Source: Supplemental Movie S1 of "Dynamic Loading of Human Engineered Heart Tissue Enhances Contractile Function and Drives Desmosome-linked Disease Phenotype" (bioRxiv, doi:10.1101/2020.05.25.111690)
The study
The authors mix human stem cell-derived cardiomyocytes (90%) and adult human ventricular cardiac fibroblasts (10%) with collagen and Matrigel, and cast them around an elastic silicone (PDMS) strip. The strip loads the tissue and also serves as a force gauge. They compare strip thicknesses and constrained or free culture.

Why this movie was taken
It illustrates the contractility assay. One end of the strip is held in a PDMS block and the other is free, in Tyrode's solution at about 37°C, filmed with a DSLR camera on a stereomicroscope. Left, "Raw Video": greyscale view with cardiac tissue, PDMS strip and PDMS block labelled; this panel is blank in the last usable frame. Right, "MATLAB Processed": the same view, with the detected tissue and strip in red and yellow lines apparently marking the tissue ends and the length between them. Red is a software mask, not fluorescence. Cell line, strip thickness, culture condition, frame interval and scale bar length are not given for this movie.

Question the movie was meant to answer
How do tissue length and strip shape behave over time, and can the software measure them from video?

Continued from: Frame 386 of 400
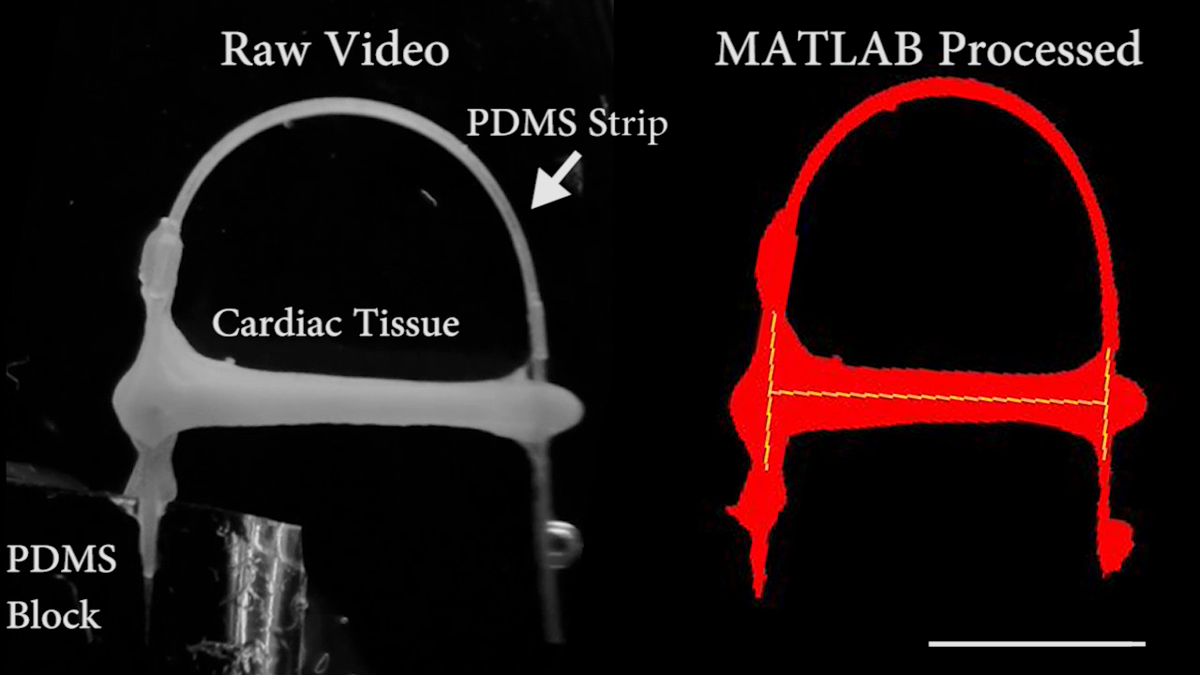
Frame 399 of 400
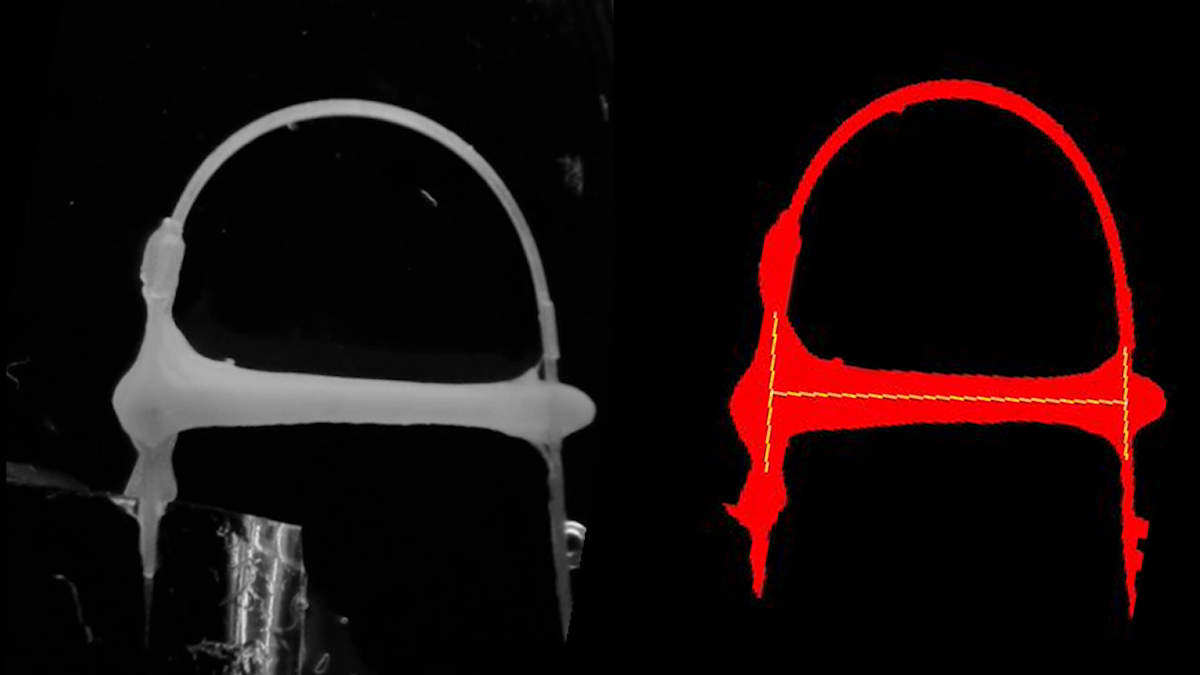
The muscle completes the twitch it had just begun and comes back to diastole. The tissue loses roughly another 4% of its length, nearly all of it within the first few frames. It stays short while the free end sinks to its lowest, then re-lengthens by about 10%, fastest midway, and the last two frames barely change. The tissue now rests about 5-6% longer than in the previous frame, near its earlier maximum, with its tilt largely undone.

The strip is loaded throughout, and each bit of shortening bends it further. The added load is probably small: in the authors' own strip simulations, closing an arch of similar shape by about a seventh raises the force by only about 7%, so a twitch of this size should raise it by roughly 5%. Shortening therefore probably slows near its peak mainly because activation stops rising and crossbridges detach, rather than because the load climbs. As calcium falls, the stored bending energy can re-extend the tissue.

The next beat is not yet visible, as expected for a rhythm of about 19-20 frames. The contraction and its recovery remain repeatable, and the pacing source unresolved.

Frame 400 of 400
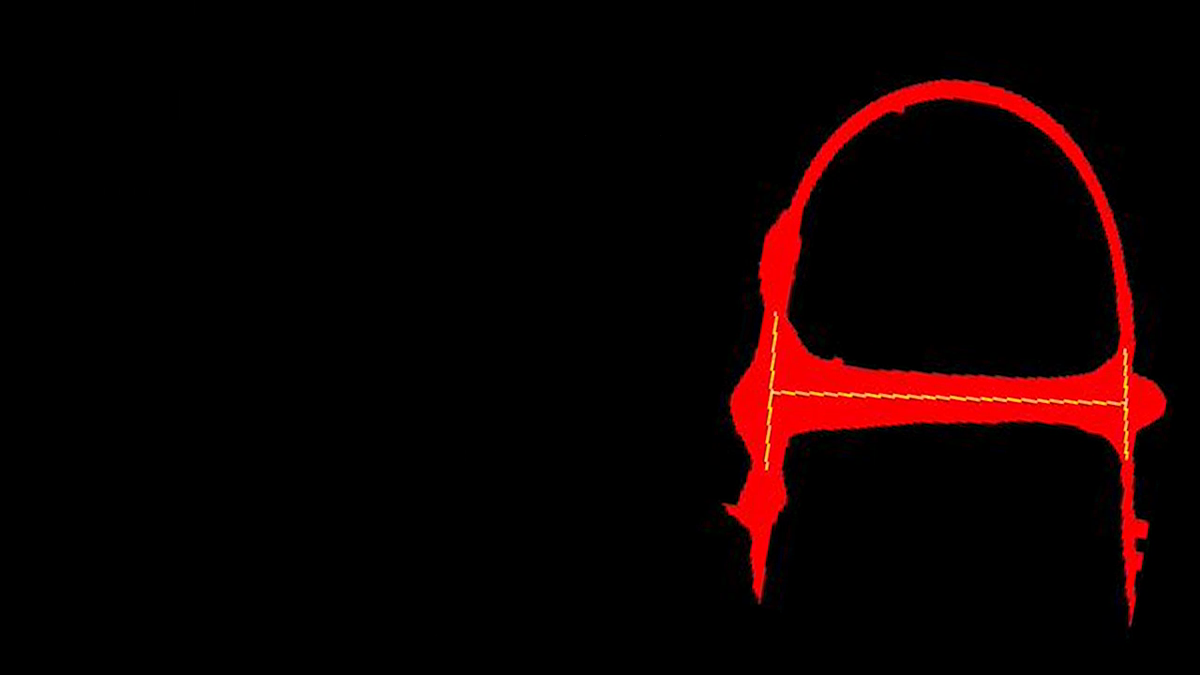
The muscle remains in diastole, with no measurable change over this single frame. Its traced length and slight tilt are the same within tracing error, and the free leg and arch hold their positions, so neither a new twitch nor further re-lengthening is evident. The strip is still deeply bent, so the resting tissue must still be pulling on it. Passive tension from matrix and cells, probably with some fibroblast tone, balances the strip's recoil and sets the preload for the next beat.

The raw panel has gone blank, most likely because its clip ended, so this last length cannot be checked against the tissue itself. A pause here fits the plateau seen after earlier beats, but one frame cannot show how long it lasts. Because strip thickness and scale are not given, the movie supports repeatable shortening and recovery but does not yield a force value.

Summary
This engineered heart muscle works as a muscle-spring pair. Cardiomyocytes shorten the band against a bent silicone strip, and strip recoil helps re-lengthen it. Calcium cycling and cross-bridge action are known from other work and were not imaged here.

At frame 151 the tissue was already contracted. It reached its shortest near 154, re-lengthened from about 156, and by 165 rested about 8% longer than at 151. A new twitch began near 170. Twelve contractions followed the opening one, with onsets 18.8-20.8 frames apart (mean 19.5).

Every one of those beats shortened the tissue by 9.2-9.6%. Peak shortening came in five to six frames, and the full return took about seven to nine, most of it in five. The free end sank lowest about two frames after the tissue was shortest, so the loop's swing lagged the muscle. Resting length returned each time, giving no sign of fatigue, contracture or alternating beats over this span.

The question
The movie answers the question largely for length and partly for shape. Tissue length clearly cycles, and strip shape follows it, with a narrower arch and inward free leg when the tissue is short. The waist thickens by about 4-5% when the tissue is short, as constant volume predicts, so the shortening is real.

The software tracks relative length well: the raw free end and the traced length change together with essentially no lag, although the processed view is about 10% narrower and 6% taller, a display-proportion difference. Strip measurement is less secure. At rest the lower free leg and its bead run into the slanted edge of the recorded field and are cut off, at 251 and 329 the mask loses part of the dim lower leg, and no curvature readout appears. The raw view is blank at 400. Without frame interval, scale or strip thickness, rate and force cannot be derived.

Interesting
1. Beat intervals vary. They shorten from nearly 21 frames to under 19 and then lengthen again to nearly 20, a variation of about 3%. Timing by onset and by recovery gives the same intervals within a quarter of a frame, and the contracted phase lasts almost the same each time, so the pause between beats is what changes. This favours a spontaneous pacemaker over fixed-rate pacing, as in spontaneously beating stem cell-derived aggregates (PMC6403385). A looped clip is excluded, because a drifting speck in the bath never repeats its path. I am confident of the variation, less so of its source. Field-potential or voltage-dye recording, with and without pacing, would test it.

2. Re-lengthening is slower than shortening. Slow calcium removal in immature cardiomyocytes could cause this, but strip and tissue viscosity could too. I am confident of the asymmetry, not the cause. Calcium imaging during beats, SERCA modulation, and releasing a blebbistatin-treated tissue from an imposed stretch would separate them.

3. The muscle probably works against a nearly constant load. In the authors' strip simulations, an arch of similar shape gains only about 7% in force when its span closes by about a seventh, so these twitches should raise the load by roughly 5%. Resting tension would then be almost as large as peak tension, and small length errors would matter little for total force but much for the active part. This is an inference, because the simulated strip is not held in a block and this strip's thickness is unknown. Measuring strip force directly during a beat, then relaxing the tissue with blebbistatin to see how much resting tension is cellular, would test it.

